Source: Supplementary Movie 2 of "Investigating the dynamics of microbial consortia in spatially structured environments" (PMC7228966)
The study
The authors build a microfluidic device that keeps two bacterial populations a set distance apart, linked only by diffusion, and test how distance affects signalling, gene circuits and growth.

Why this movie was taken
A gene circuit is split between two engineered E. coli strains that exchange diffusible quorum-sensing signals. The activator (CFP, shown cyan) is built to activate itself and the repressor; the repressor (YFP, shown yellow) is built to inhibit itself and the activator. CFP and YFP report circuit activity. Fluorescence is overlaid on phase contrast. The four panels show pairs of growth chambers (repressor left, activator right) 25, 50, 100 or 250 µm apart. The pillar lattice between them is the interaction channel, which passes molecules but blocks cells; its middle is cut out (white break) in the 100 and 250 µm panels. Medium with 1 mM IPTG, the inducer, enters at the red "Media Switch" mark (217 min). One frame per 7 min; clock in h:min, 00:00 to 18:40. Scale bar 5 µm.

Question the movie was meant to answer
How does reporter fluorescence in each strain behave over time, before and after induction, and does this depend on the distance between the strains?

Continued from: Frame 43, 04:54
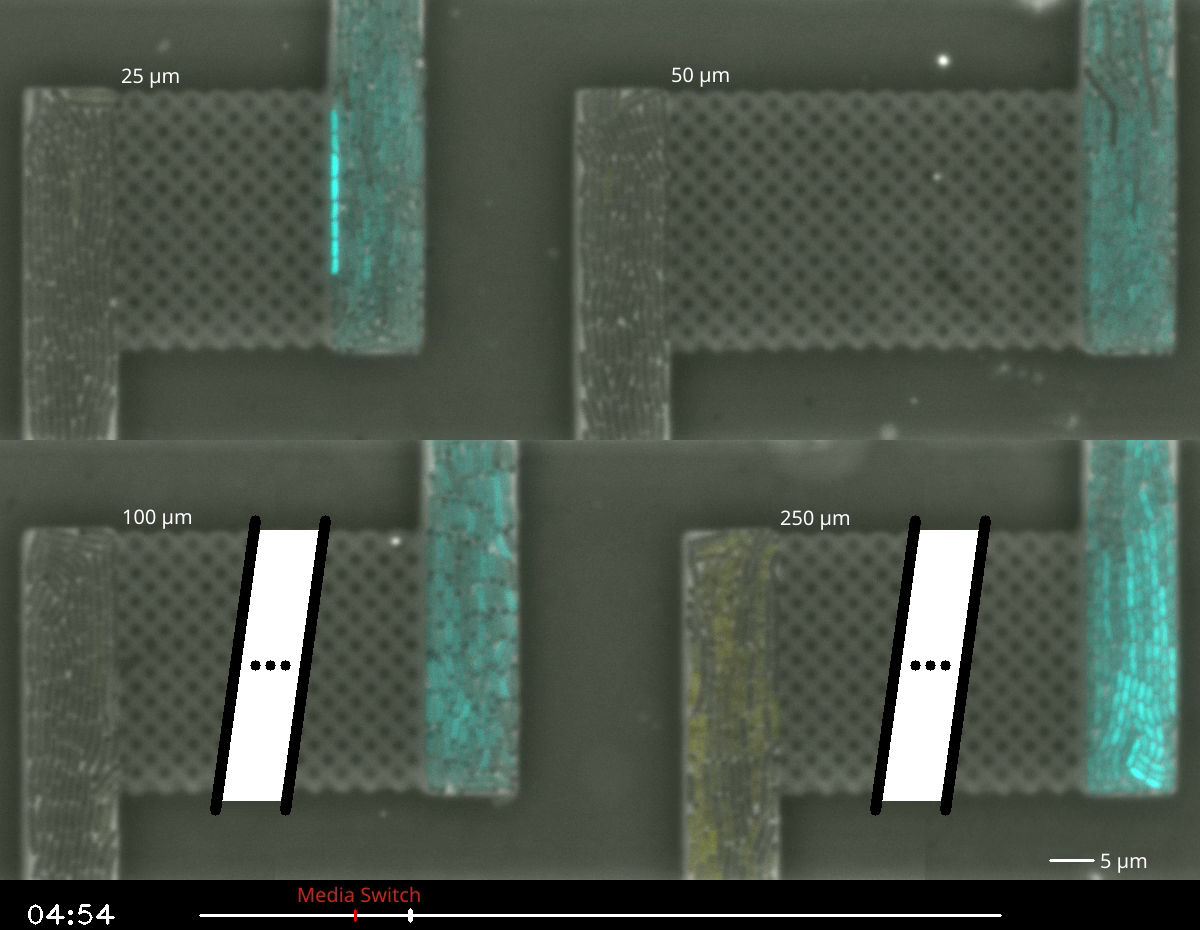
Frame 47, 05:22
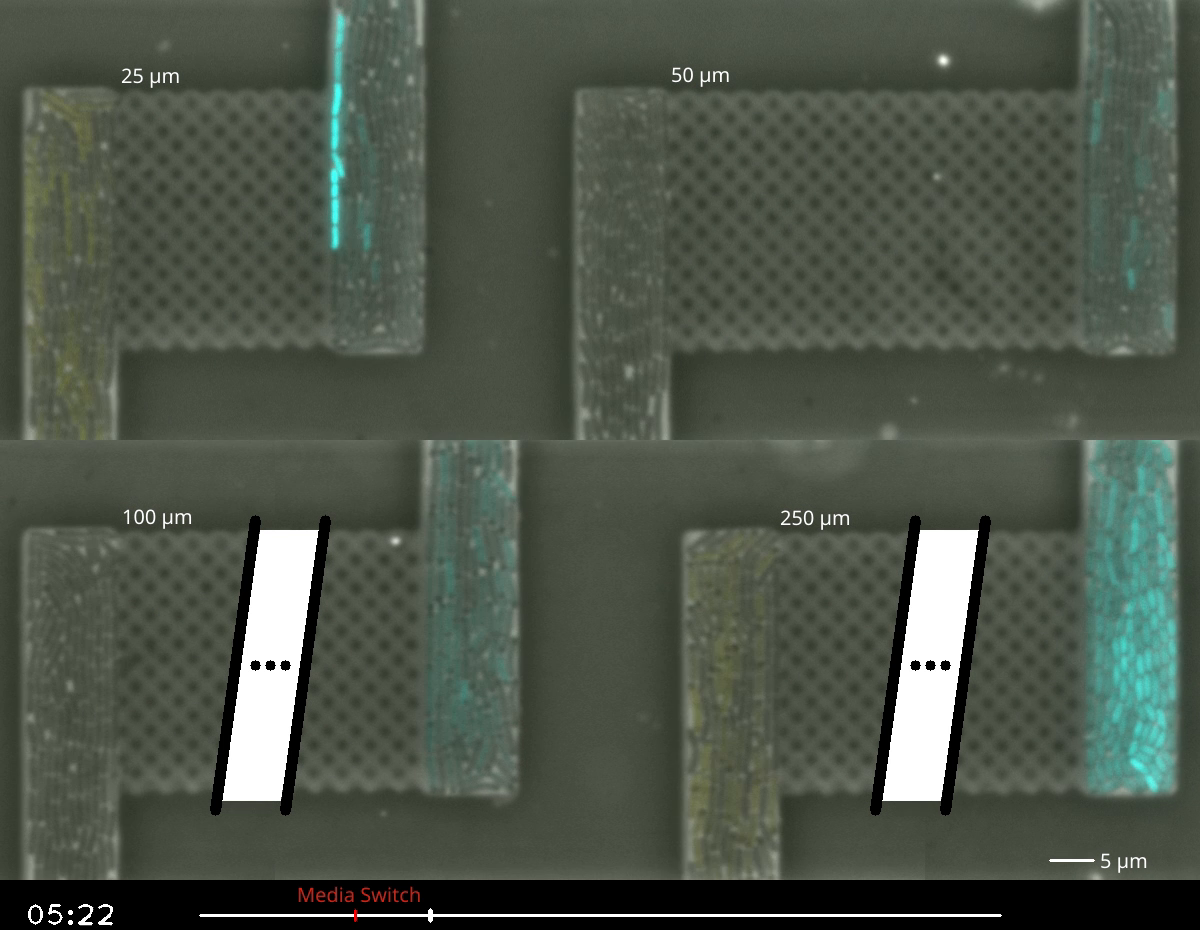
The repressors at the shortest distance restart on their own while the activators are still switching off. At 25 µm, CFP fades from most activators, yet the repressors, almost dark at 04:54, regain YFP from about 05:15, clearly by 05:22. Reporter below the display cutoff may make this rise look more sudden than it is. They are probably escaping self-inhibition as the repressor's signal and LacI decay, perhaps driven by leftover activator signal and by the persistently bright file; 50 µm repressors remain dark.

A few activators beside the bright file and a few 50 µm files stand out as their neighbours darken, but they dim or hold steady rather than brighten. They are therefore residual cells that lose CFP more slowly, not a second firing.

The bright file lengthens only about 1.4-fold while its neighbours' CFP nearly vanishes, so dilution alone is too slow and active proteolysis probably contributes; in a related consortium the circuit proteins carry degradation tags (PMC7374166).

The 100 µm activators are still switching off. At 250 µm, YFP peaks near 04:54 and CFP around 04:54–05:01, then both weaken. The longest gap therefore does not prevent turnover, as my last note might have implied; its pulse is later and longer.

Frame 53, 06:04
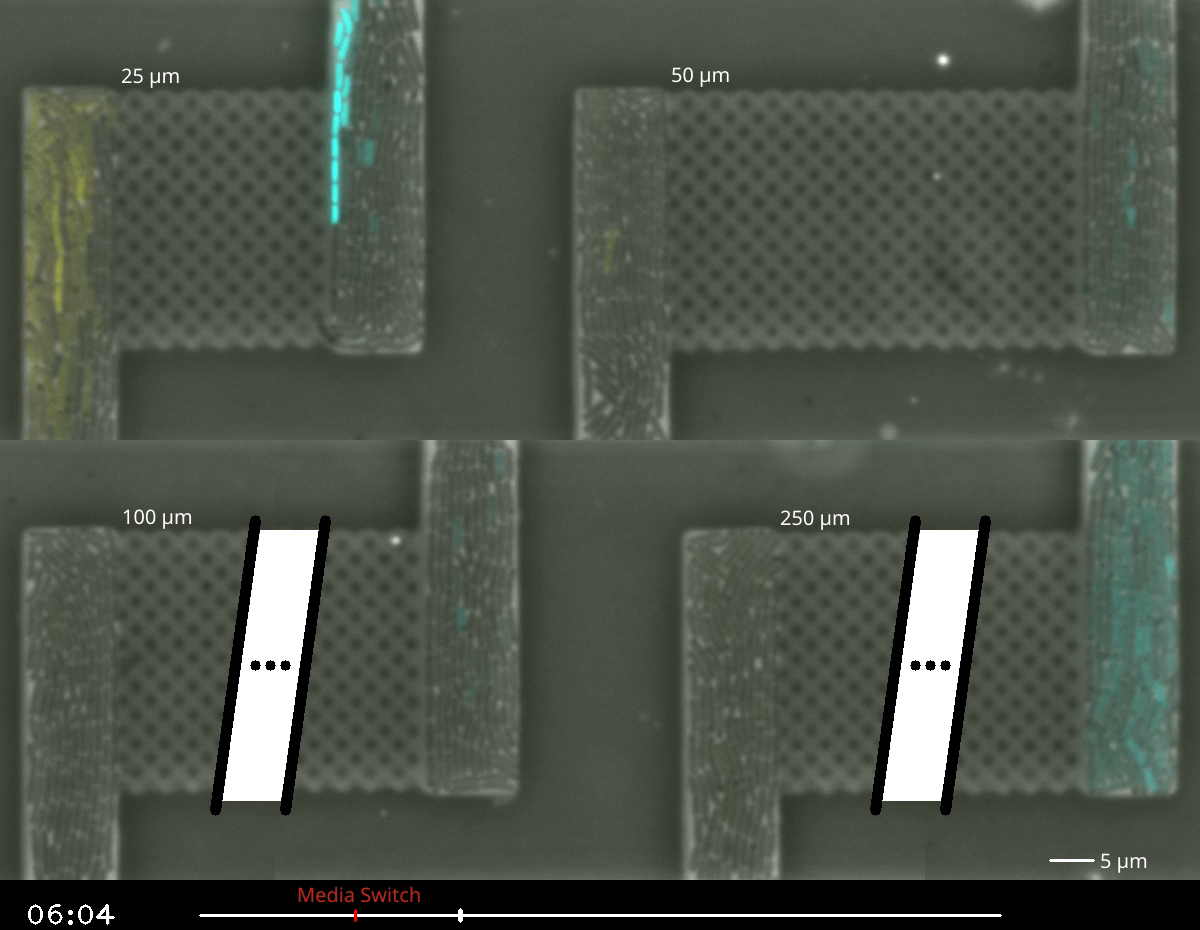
The repressors continue a second YFP rise at short range without a matching population-wide CFP rise. At 25 µm, YFP climbs until about 05:36 and then holds steady, strongest in elongated files, while most activators there stay dark apart from the bright file. At 50 µm, a small YFP patch emerges from about 05:43–05:50 as the few CFP-positive files dim.

The plateau at 25 µm suggests that synthesis has come into balance with dilution and reporter loss, instead of ending quickly as in the first pulse. Residual activator signal is probably enough to drive the repressors, and the bright file may supply extra signal across this short gap. Renewed repressor output could in turn hold nearby activators off.

That file stays bright, but growth of dark cells behind it carries its tail toward the open end, so the lineage may be flushed out.

The 100 µm activators are nearly off by 05:50. At 250 µm, CFP declines broadly and YFP almost vanishes, so the late pulse ends in both strains, YFP first.

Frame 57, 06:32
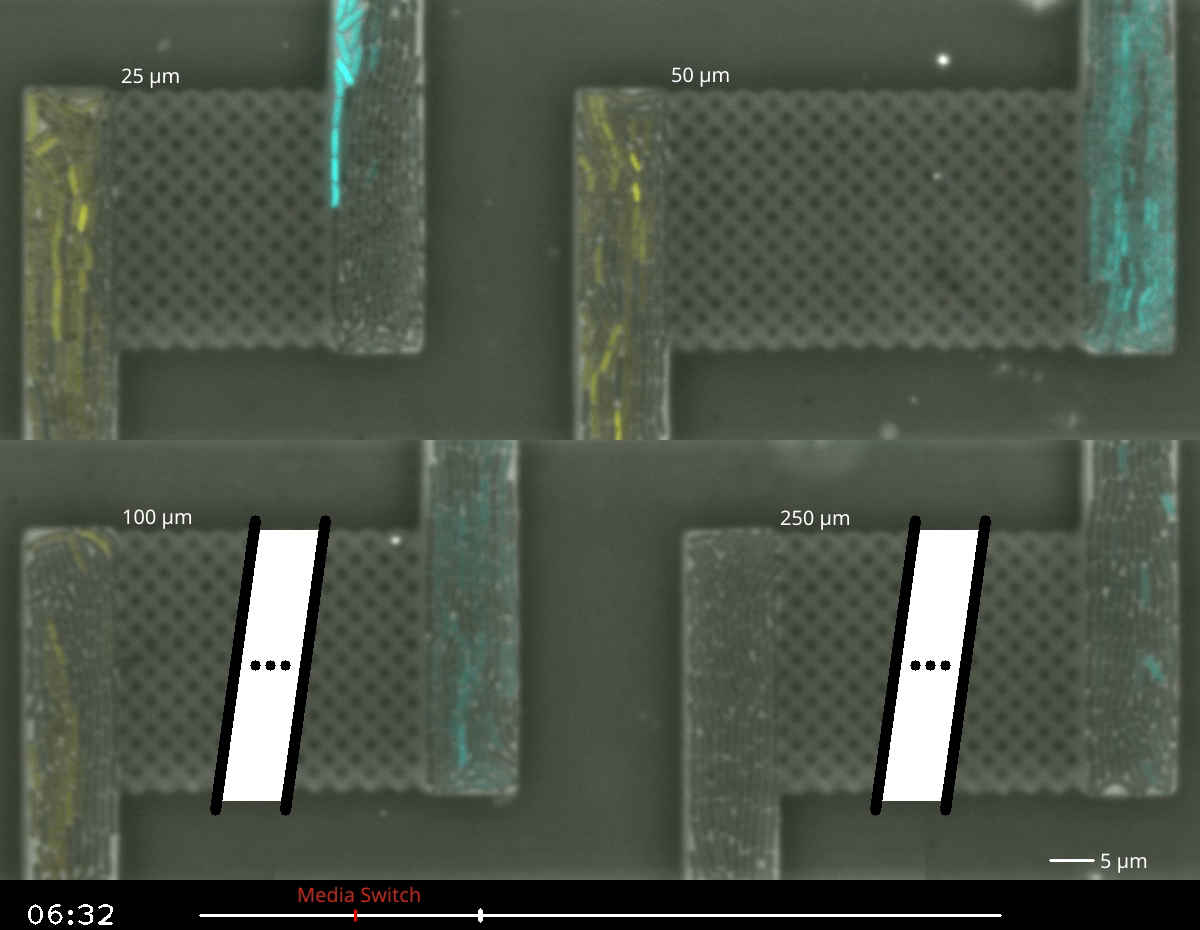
The circuit fires a true second pulse at 50 µm and is starting one at 100 µm, so it is cycling in both strains there. At 50 µm, YFP and weak CFP spread through both populations by 06:11, then strengthen together; many activators relight, so this is not regrowth of the few residual CFP cells. At 100 µm, YFP is clear by 06:18, but CFP rises broadly only around 06:25–06:32. Repressors may escape inhibition first, or respond to activator signal still too weak to give visible CFP.

The repressors' earlier YFP rise at 50 µm now looks like the leading edge of this pulse. At 25 µm, YFP stays high, yet activators outside the bright file remain dark: strong nearby repression is possible, as is circuit loss in the cells that now fill the chamber.

At 250 µm, CFP nearly vanishes within 28 min, probably too fast for growth dilution alone, supporting active proteolysis. Its repressors are dark, so this pair is now out of phase with 50 and 100 µm.

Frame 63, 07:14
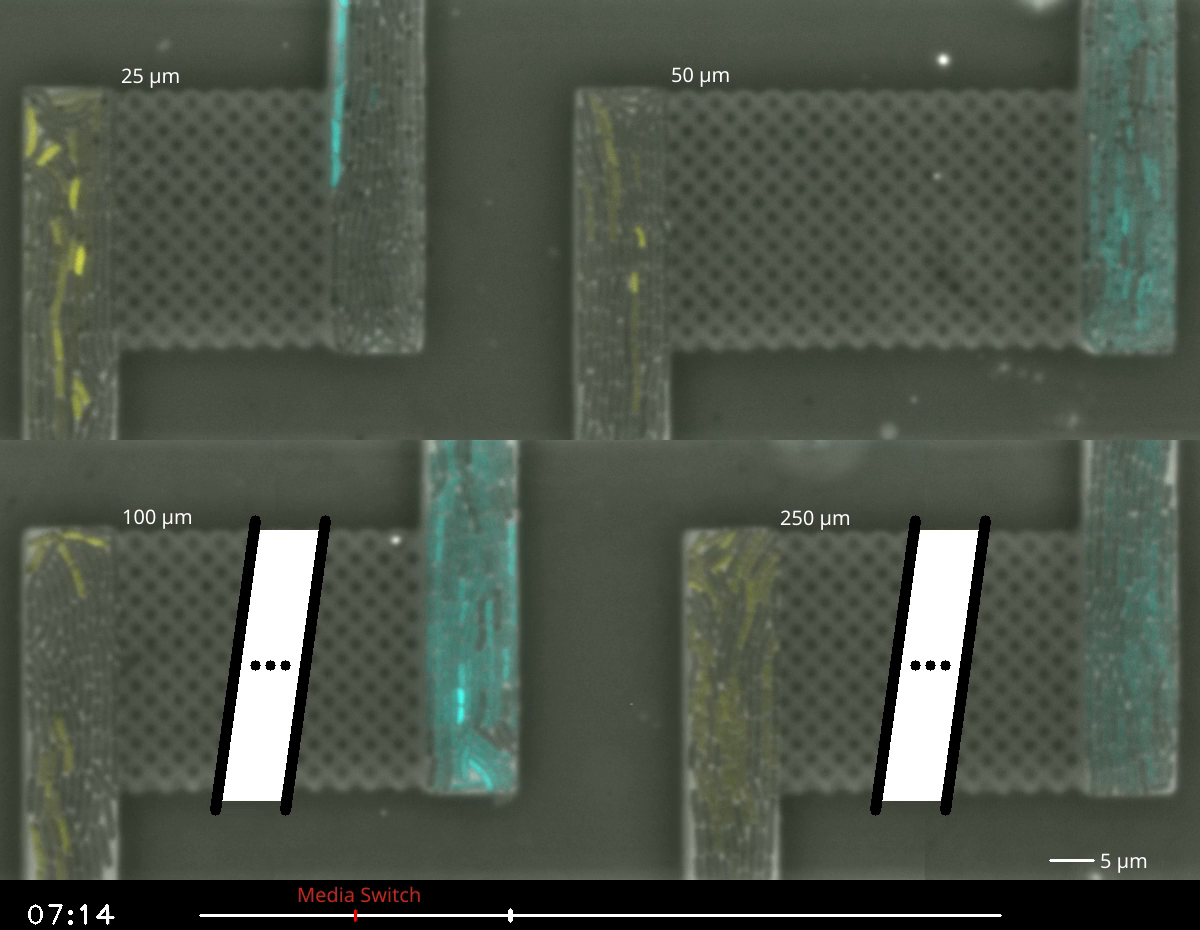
The circuit begins a second pulse at 250 µm, so all three longer-distance pairs have now refired, in order of spacing: 50, 100, then 250 µm. At 250 µm the last residual CFP cells fade while weak CFP spreads through the whole activator population from about 07:00–07:07. The repressors, dark until then, show broad YFP at 07:14, fitting activator signal reaching them across the gap; a display cutoff may exaggerate that suddenness. Onset-to-onset times are roughly 2.6, 3.0 and 3.2 h, hinting that weaker coupling slows the cycle, though each is one chamber and one cycle.

The 100 µm activators amplify quickly until about 06:53–07:00, then level off, while YFP opposite stays patchy. At 50 µm, YFP falls first and CFP eases later, probably as repression returns.

At 25 µm, weak YFP disappears from most repressors, leaving scattered bright cells. The CFP-bright lineage narrows and now dims, losing more than a third of its brightness after about 06:40, so its cells have stopped keeping pace with dilution. A permanent escape from repression therefore looks less likely than a prolonged but reversible ON state. The other activators remain dark; if repression alone holds them off, they should relight as YFP falls, whereas circuit loss would keep them dark.

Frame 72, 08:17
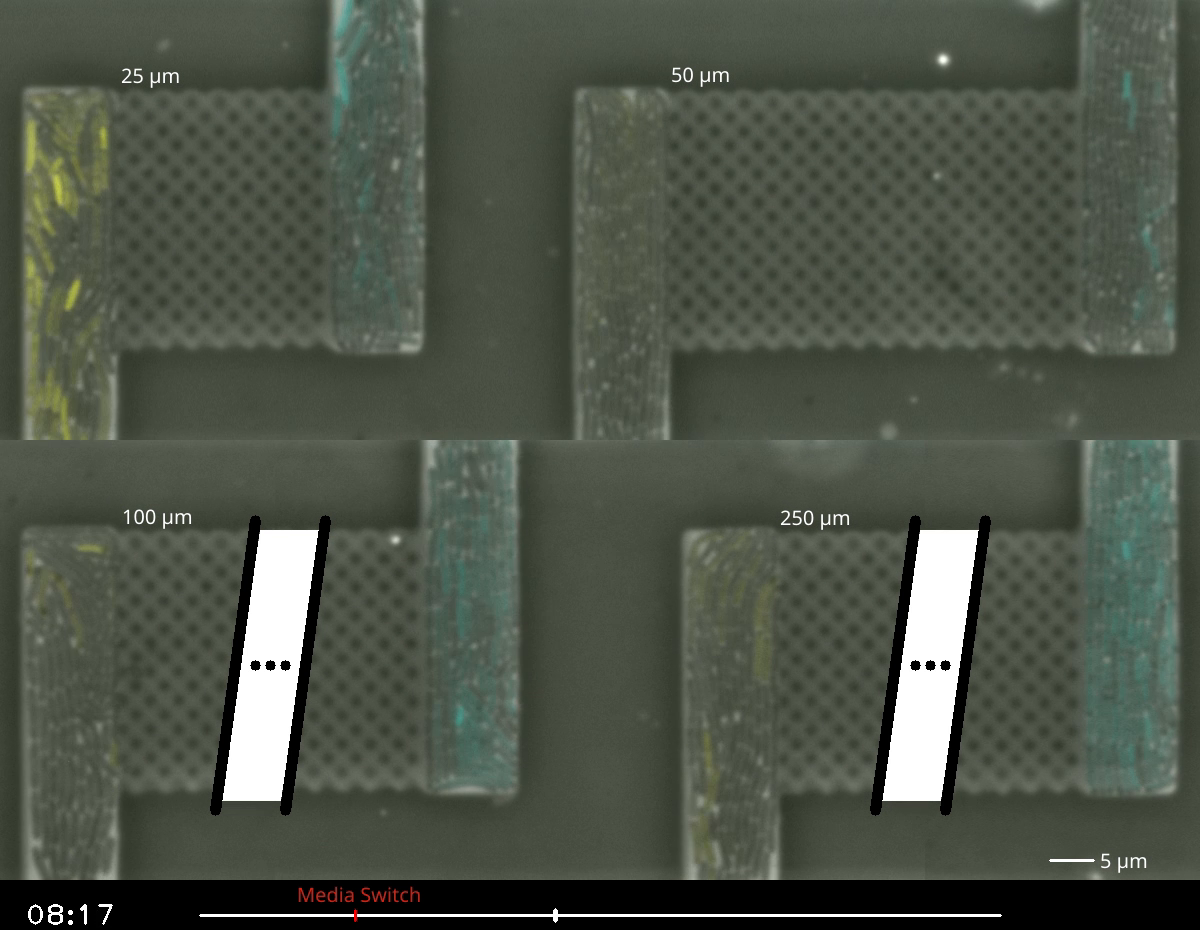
The 25 µm pair finally fires a joint second pulse while the three longer-distance pairs switch off. At 25 µm, the mostly dark activators gain faint CFP by 08:10 and broader CFP by 08:17, as YFP spreads from scattered repressors through much of the population opposite. Because these activators relight after YFP had subsided, wholesale circuit loss is unlikely; repression probably held them off. The old bright file keeps dimming and breaks up, no longer standing apart as an ON lineage. This CFP onset comes about 4.5 h after the first, so my hint that weaker coupling slows the cycle does not extend to the shortest gap.

At 250 µm, YFP peaks around 07:21–07:28 and falls ahead of CFP, which eases after about 07:42. This CFP rise lasts roughly 40 min, against about 70 min before, so the long first pulse was probably partly a start-up effect rather than distance alone.

At 50 µm only residual CFP cells remain; 100 µm CFP stays on a plateau until about 07:35 and then fades about as steeply. Returning repression and reporter loss probably explain both. A barely visible YFP tint in the 50 µm repressors may herald another pulse.

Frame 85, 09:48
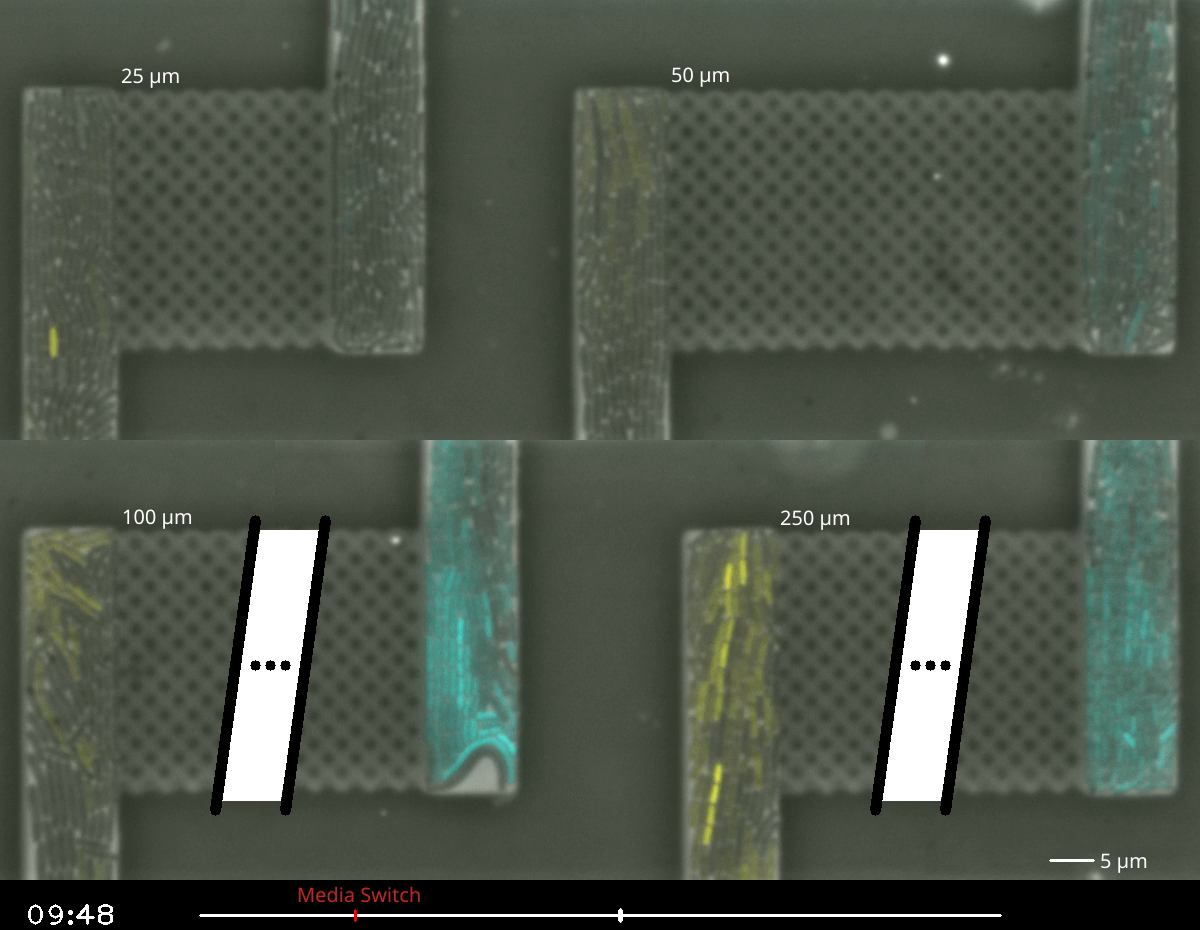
The circuit fires a third pulse in both strains at 100 and 250 µm, while the 25 µm pair switches off. At 100 µm, CFP nearly disappears by 08:45, as faint YFP returns opposite; the activators have relit by 09:06 and then amplify strongly. At 250 µm, CFP reappears first, around 09:20, and patchy YFP follows by 09:41 and is strong by 09:48, fitting activator signal driving the repressors. These cycles last roughly 2.6 and 2.3 h, so my suggestion that greater distance slows the cycle no longer holds.

At 50 µm, the repressors pulse largely alone: YFP spreads by 08:24–08:31 and is gone by about 09:20, with only residual CFP opposite. That repressor output probably held the activators down; weak CFP and YFP now return together. At 25 µm, YFP fades from about 08:24 and CFP from about 08:40, so the repressors again shut down first; one bright repressor is left.

The closed-end activators at 100 µm bend around a growing cell-free pocket, possibly a gas bubble, yet the population still fires.

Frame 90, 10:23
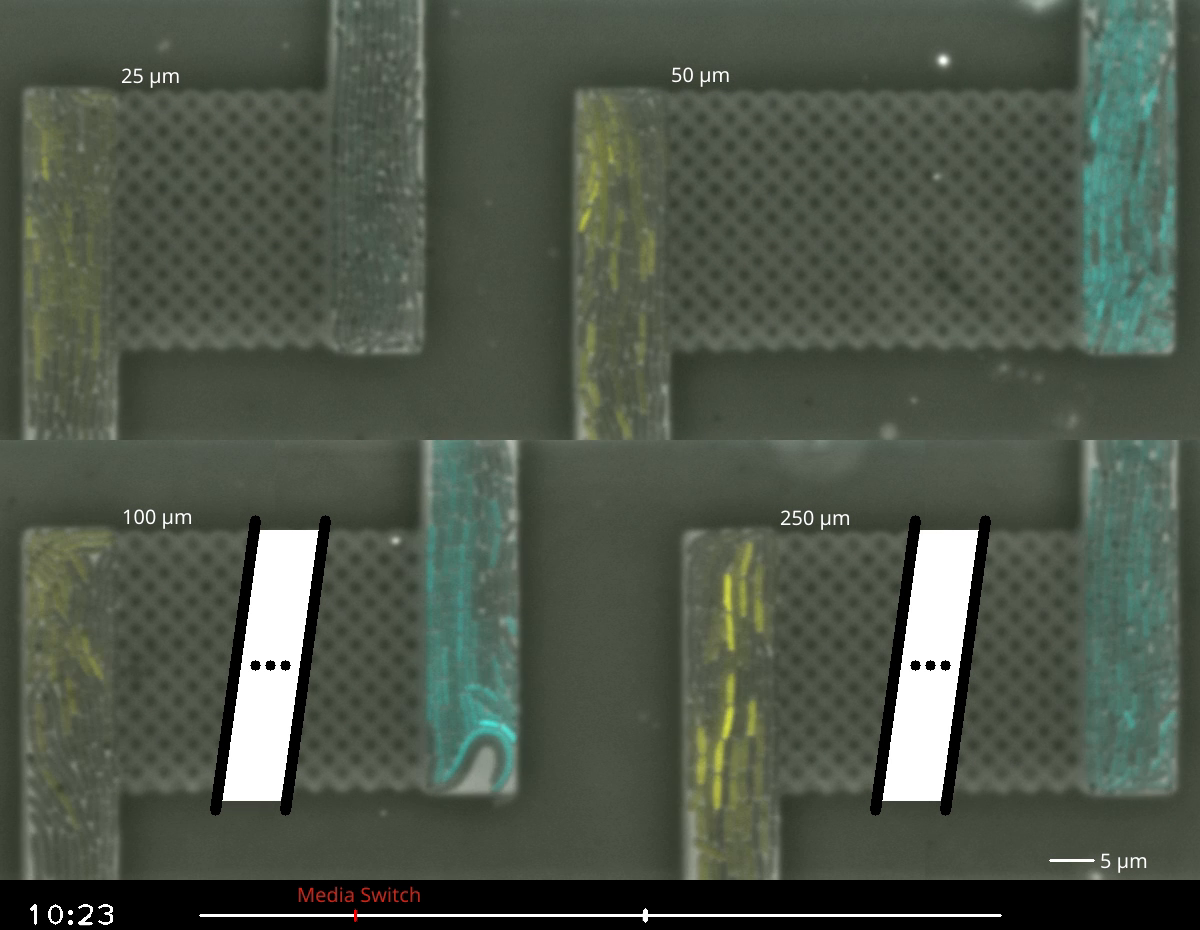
The circuit fires a full third pulse in both strains at 50 µm. YFP jumps across the repressors by 09:55 as CFP climbs through the activators and levels off around 10:16–10:23. The preceding repressor-only pulse therefore postponed, rather than ended, activator firing. A few activator files stay dark, probably from inherited differences in circuit dose.

At 25 µm, growth carries the lone bright repressor away, then weak YFP appears broadly by 10:09 and becomes patchy. Activators gain only a trace of CFP, so repression may again be holding them back. This restart comes about 2 h after the last, so the earlier 4.5 h CFP interval was probably a skipped activator pulse rather than one slow cycle.

The third pulse meanwhile passes its peak in the other two pairs: CFP turns down at 250 µm from about 09:55 and at 100 µm only after about 10:02, as repression probably returns. YFP at 250 µm peaks near 10:00, then retreats to a few bright files while most neighbours dim, suggesting lineages with weaker self-inhibition or slower reporter loss. Distance still gives no simple ordering.

